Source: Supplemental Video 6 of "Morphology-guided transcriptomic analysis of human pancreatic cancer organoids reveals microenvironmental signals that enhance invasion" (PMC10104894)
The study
The authors grow fresh organoids from surgically resected human pancreatic ductal adenocarcinomas in collagen I gels, class how they invade the gel (mesenchymal: sharp single-cell protrusions; collective: curvilinear multicellular projections), profile gene expression, and test ligands that fibroblasts may supply.

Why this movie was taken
It belongs to the ligand treatment assay, in which organoids from each tumour were split between feeding medium alone (control) and medium with TGF-β1, IL-6, CXCL12 or MMP9. The text cites Videos 5 and 6 together for this assay; the caption gives only the video number, so whether this organoid is control or treated, and with which ligand, is unsure. One panel, greyscale transmitted light, no fluorescent marker. One organoid is near the centre. Scale bar 50 µm. No clock is printed and the frame interval is not given; in the assay, organoids were imaged 72 h after ligand addition.

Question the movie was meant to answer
How does the shape of the organoid and its border with the gel behave over time in this assay, and which invasion pattern, if any, does it show?

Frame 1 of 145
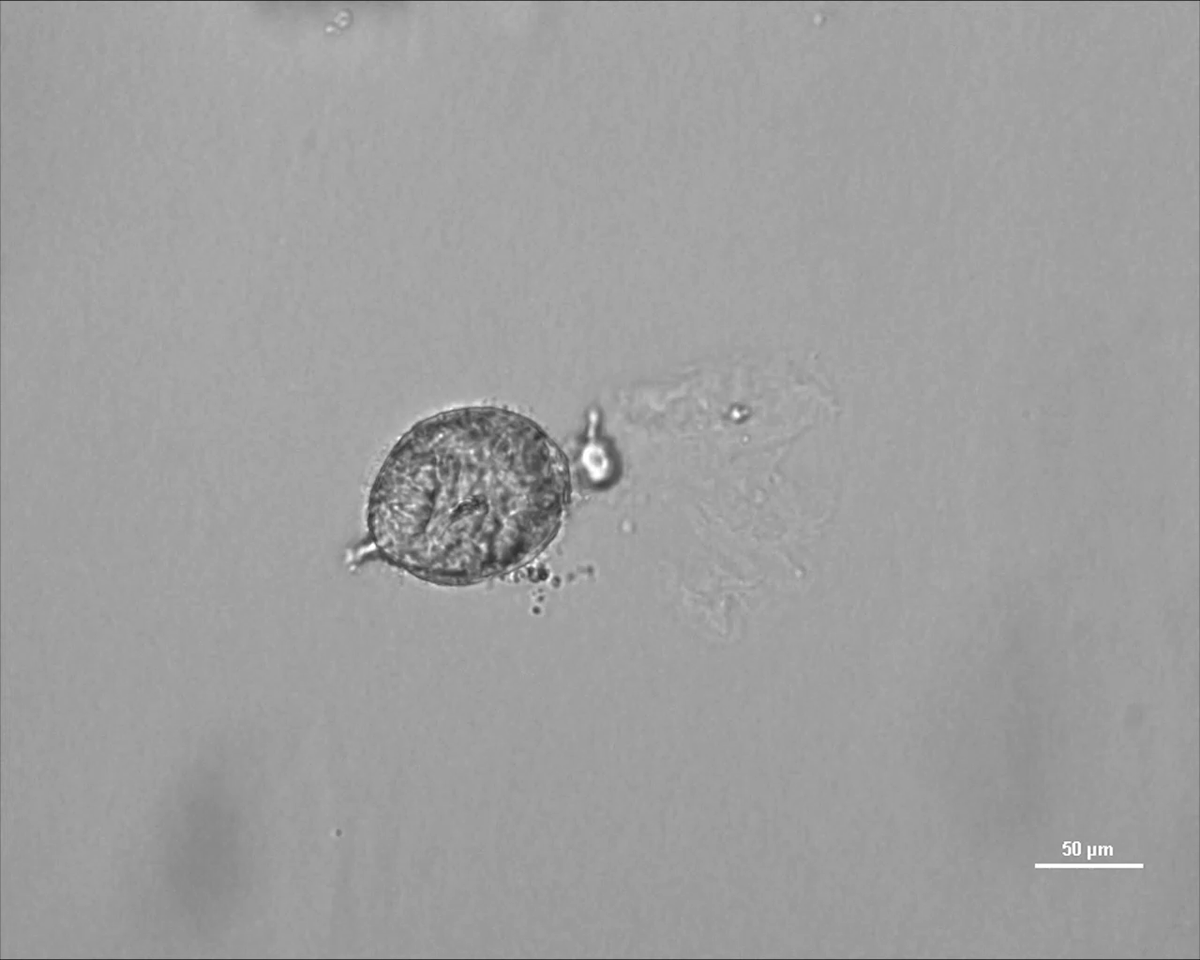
The organoid is a clump of human pancreatic cancer cells embedded in collagen I, the main fibrillar protein of this tumour's scarred stroma. Its cells probably hold together through epithelial junctions, with cortical actomyosin keeping the outer surface taut, as in other carcinoma organoids. To invade, they must grip the collagen through integrins, then pull on it, squeeze through it or cut it. If junctions hold, cells advance as a multicellular strand; if they weaken, single cells extend sharp protrusions. The assay asks whether fibroblast-type ligands shift that balance. TGF-β1, for example, drives epithelial–mesenchymal transition in many carcinomas, but this organoid's treatment is unknown.

At the start, the organoid is compact and mostly non-invasive: about 90 µm across, nearly round, with a smooth continuous rim and no clear open lumen. One short, narrow protrusion, roughly 15 µm long, already enters the gel from one side, too small to class as either pattern. Near the opposite side lies a rounded, bright cell with a thin process, perhaps a detached tumour cell or a stromal cell carried over from the resection. The faint, wrinkled sheet beyond it may be spread cells at another depth, or disturbed matrix. The dark granules at the border are probably cell debris.

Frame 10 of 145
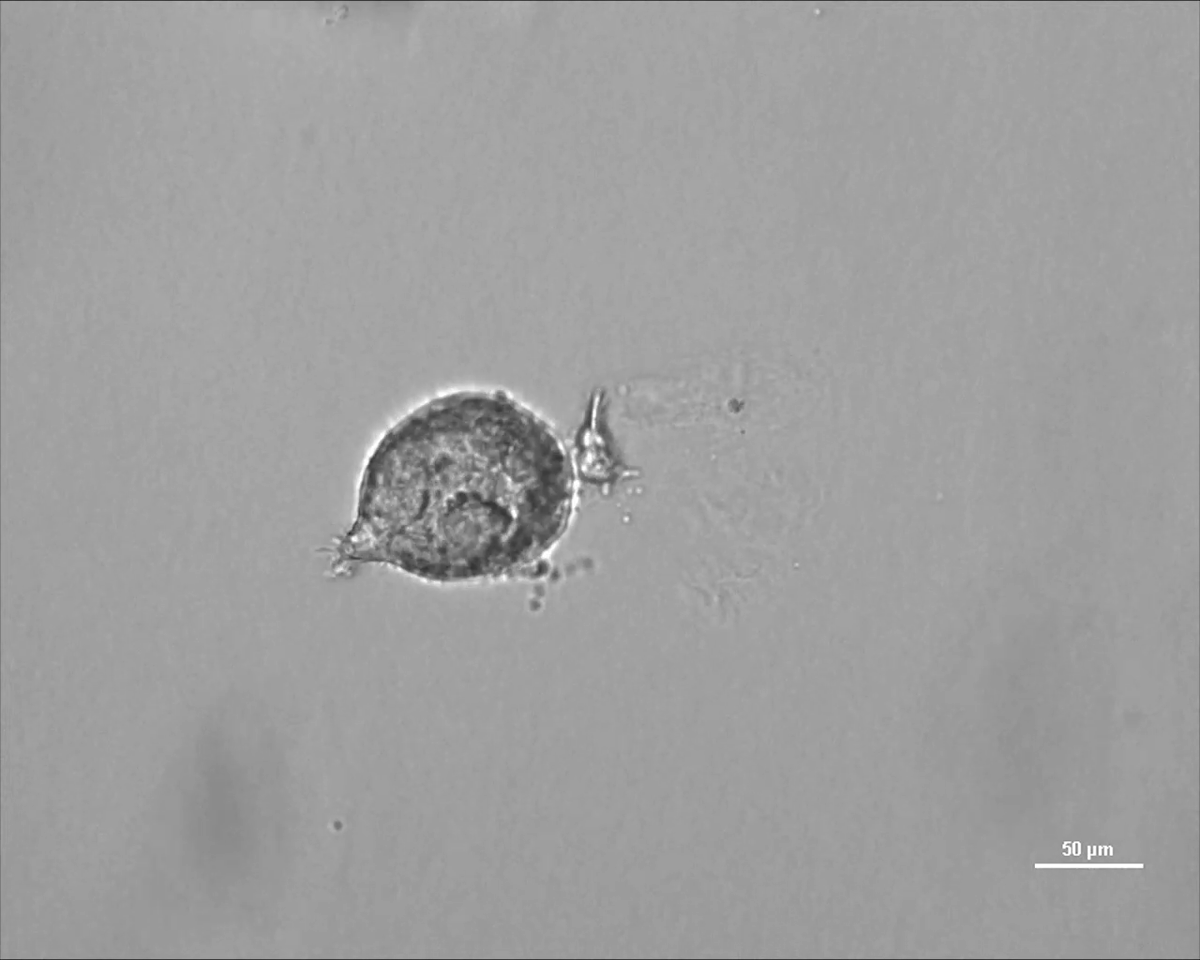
The organoid is turning its one small protrusion into an invasive front, while the rest of its border stays smooth and cohesive. The protrusion's tip splayed first: it was already forked at the start, and several fine spikes soon fanned out, reaching roughly 10 µm further into the gel. The base then widened behind them until the narrow stalk became a blunt cone, and the spikes turned over without further gain in reach. The spikes are probably actin-based extensions gripping collagen fibres through integrins, with actomyosin pulling against those grips. The broad base suggests that neighbouring cells are being drawn in behind the tip, but without visible cell borders one elongating cell could look similar. The spiky tip alone does not make this mesenchymal invasion, since leader cells of collective strands also extend spikes.

The adjacent cell has changed from rounded to angular, with new short processes, so it is alive and spreading. The focal plane also shifted, so the curved contour inside the organoid is not firm evidence of a lumen opening.

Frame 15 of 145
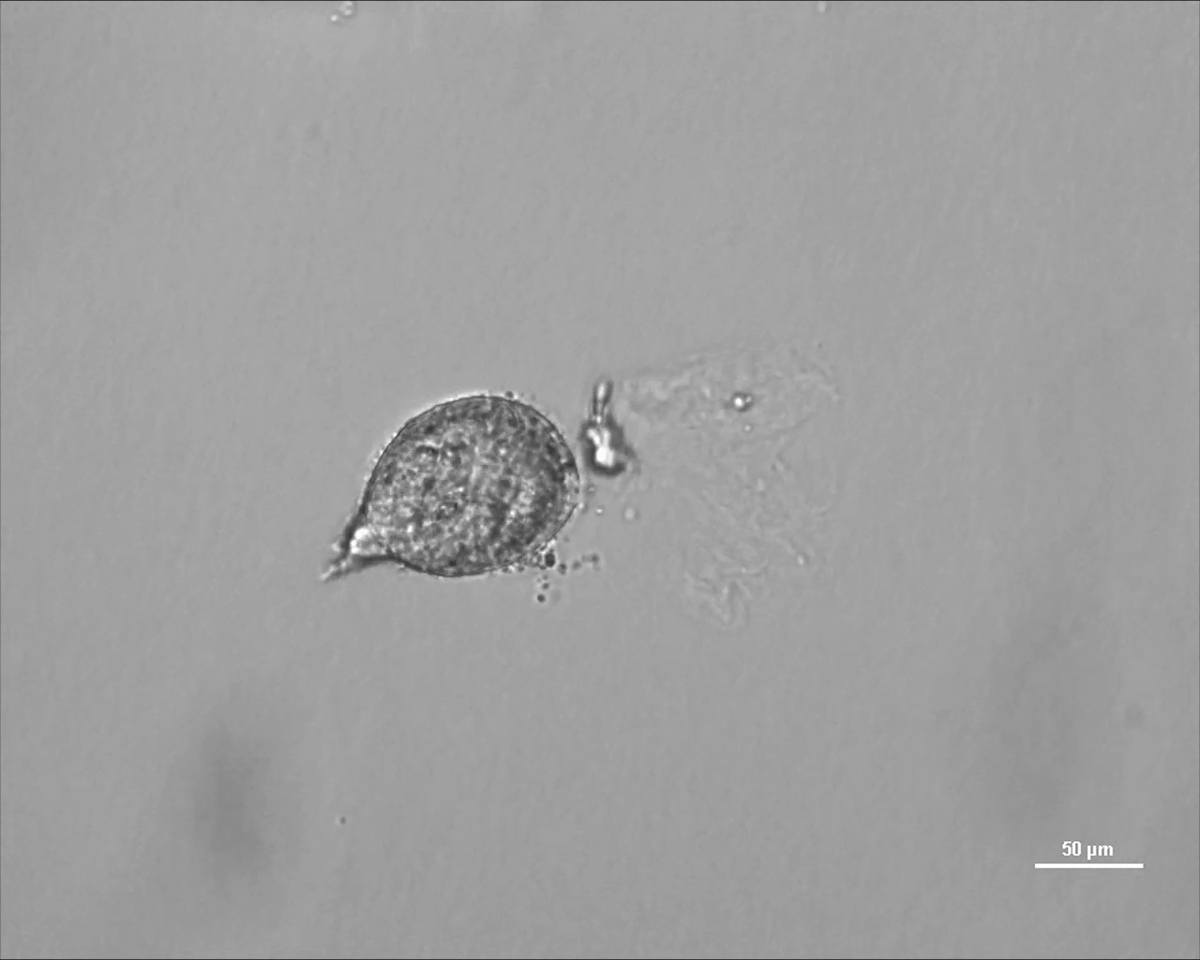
The organoid is reorganising its invasive front rather than advancing it. The splayed spikes have given way to one tapered beak that has swung by roughly 10 µm to a new heading, with little net gain in reach. Most of this happened early in the interval, and the beak then held its direction. Probably most spikes let go of the collagen while those with firmer grips persisted, so that actomyosin tension was focused along one axis. A bright, rounded bulge at the beak's base may be a leading cell body, but the beak is still continuous with the organoid and no cell has left, so neither invasion class is established.

On the far side, the border briefly formed a thin corner near the neighbouring cell, then rounded off again, so no second front has been established. That neighbour has withdrawn its lower processes and become compact and bright, keeping one process: its spreading was reversible. The curved internal contour has faded with refocusing, which still gives no evidence of a lumen.

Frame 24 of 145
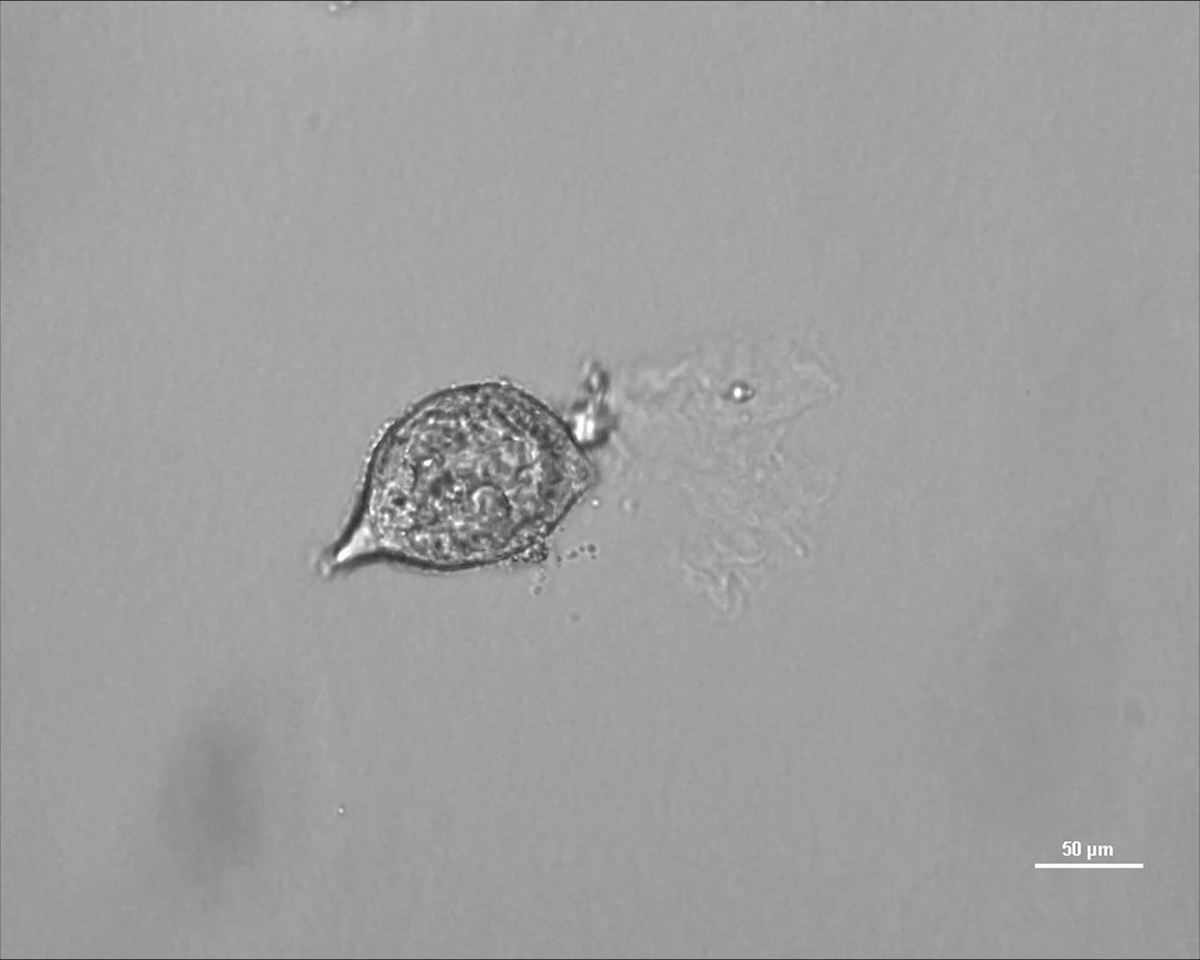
The organoid is becoming bipolar: a second pointed edge has formed almost opposite the beak and, unlike the earlier transient corner, it has persisted. The far border bulged out by roughly 9 µm over the first two-thirds of the interval, then held, turning the teardrop into a lemon shape. A thin, pale wedge of tissue spans the gap between the rounded core and the new corner, so probably one or a few surface cells are stretching outward while the core stays cohesive.

At the first pole, the beak thrust out by several micrometres as a thin finger, then drew back and splayed, ending with barely any gain in reach. Its base meanwhile filled out into a smooth cone with inward-curving sides. That shape fits a contractile surface pulled taut between collagen anchors, though tension is inferred and gel fibres are not visible. Extension followed by withdrawal suggests that the new grips at its tip were weak.

The neighbouring cell has moved several micrometres toward the organoid and now abuts it beside the new corner, perhaps by crawling or by being pulled through the gel. Overlap at different depths could mimic contact. No cell has left the organoid, so neither invasion class is settled.

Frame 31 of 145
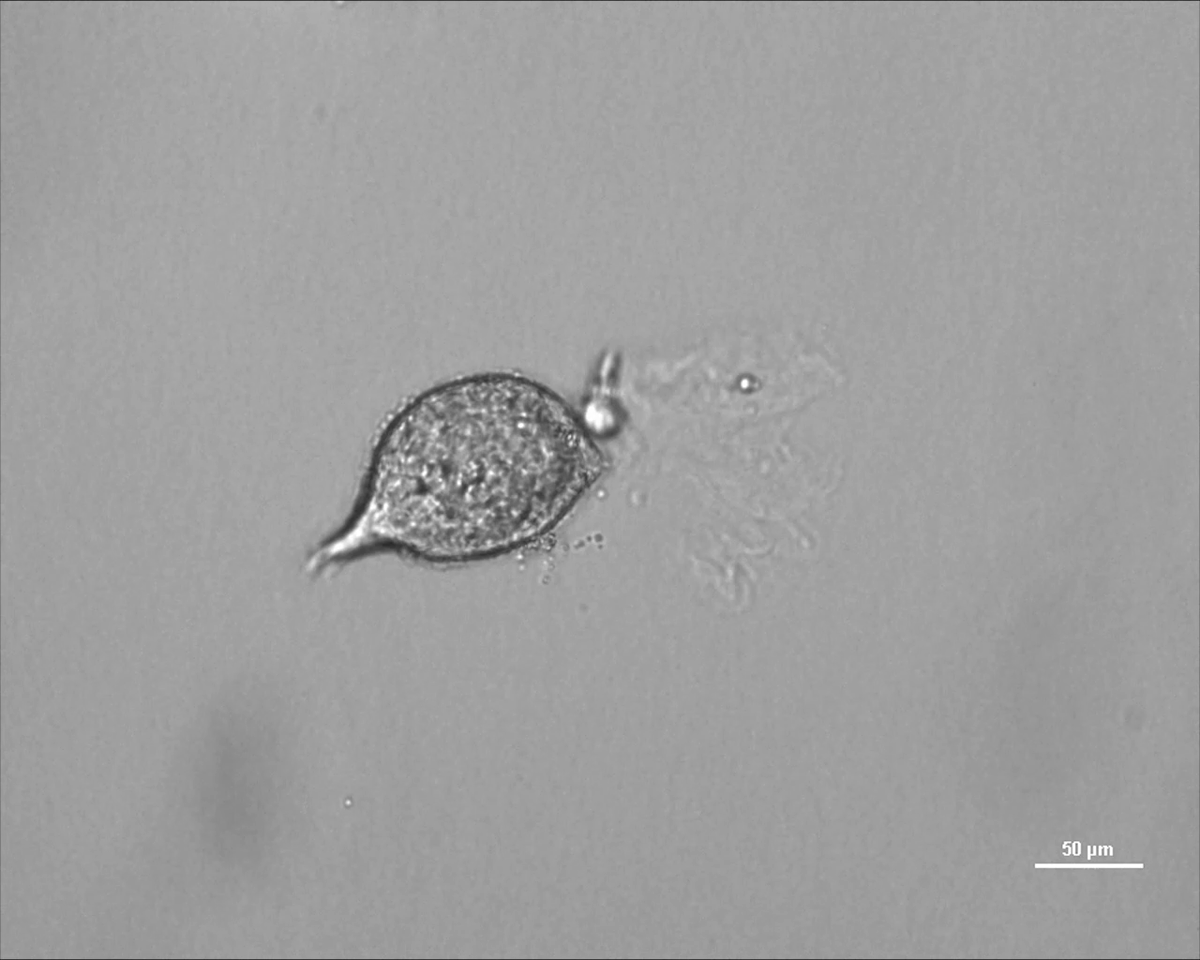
The organoid is advancing again at its first pole, where the leading edge has extended from a cone into a longer, narrow neck. Relative to fixed specks in the gel, the tip held still at first, then pushed out by roughly 15 µm and partly pulled back, for a net gain of about 10 µm. Along the way it hooked, splayed and forked. This fits a cycle of actin-driven extension, trial grips on collagen and release of weak grips. The neck's base stayed put, so the leading tissue stretched outward while the body did not follow. The neck is about one cell wide, so a single elongated cell is plausible, but a slender strand of several cells is not excluded. It remains attached.

The opposite corner persists but has gained little, so outgrowth is now uneven between the poles. The neighbouring cell has rounded into a smooth sphere with one forked process still extended. It has probably loosened its grip on the matrix; preparing to divide or dying are alternatives.

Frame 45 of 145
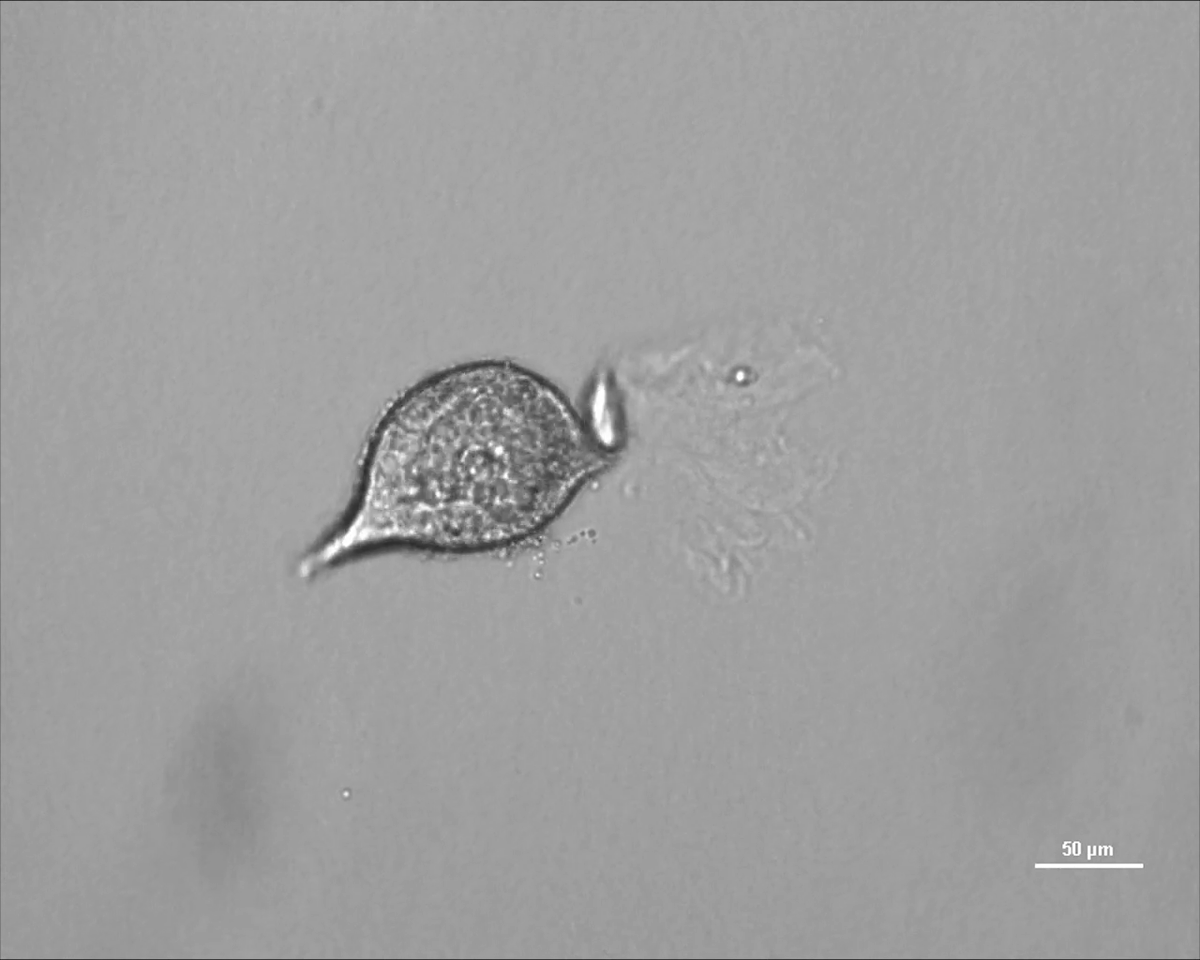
The organoid is now building its second pole, so the two ends are becoming less unequal. Relative to specks in the gel, the far corner advanced by roughly 9 µm: it first pushed out as a blunt snout, became ragged, then narrowed into a beak with inward-curving flanks. The first front followed the same blunt or splayed-to-tapered sequence, which suggests repeated extension, selective grip on collagen and tightening.

At the first pole, the tip reached about 10 µm further, then quickly withdrew, ending only a few micrometres from where it began and slightly turned. The fork merged into one tapered neck with a broad base, so adhesion at the tip, rather than protrusion, probably limits advance.

The neighbouring cell stayed spherical, then spread into a spindle whose end meets the new beak. With no daughter cells visible, its rounding now looks like reversible loss of grip, not division or death. It may be guiding or pulling the corner, though the corner began advancing first. No cell has left, so invasion class remains open.

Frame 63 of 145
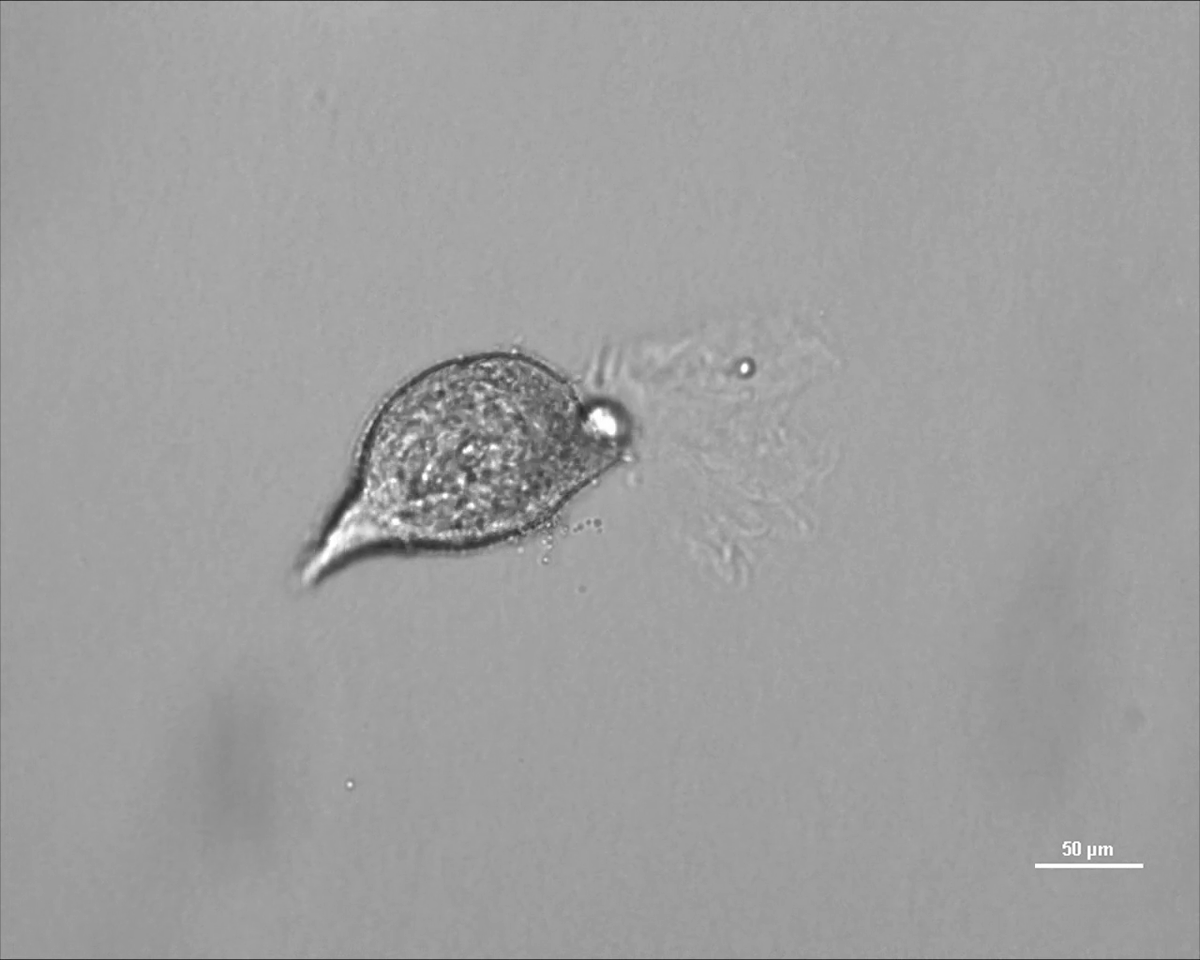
The organoid's second pole has collapsed and rebuilt, and the rebuilding itself faltered once. Its beak first stretched into a finer point, then withdrew abruptly by roughly 15 µm, leaving a blunt shoulder. It soon regained its former reach, broadened into a blunt snout, slipped back by several micrometres, and regrew more slowly into a taper ending only a few micrometres beyond its earlier reach. Probably a weak collagen grip failed under tension and new protrusions regripped over a wider base. The broader, granular wedge suggests that more tissue now backs this front, though cell borders are not visible.

The neighbouring cell contracted as the beak collapsed, so the two may be mechanically coupled. It passed through a lobed stage, probably blebbing, and rounded into one sphere against the organoid; division is not established. Because the corner regrew while this cell was lobed or rounding up, sustained pulling by a spread neighbour now seems less likely to drive it.

Relative to specks in the gel, the first pole's tip advanced roughly 7 µm, and its neck thickened. Both fronts remain attached, leaning toward cohesive outgrowth without settling the invasion class.

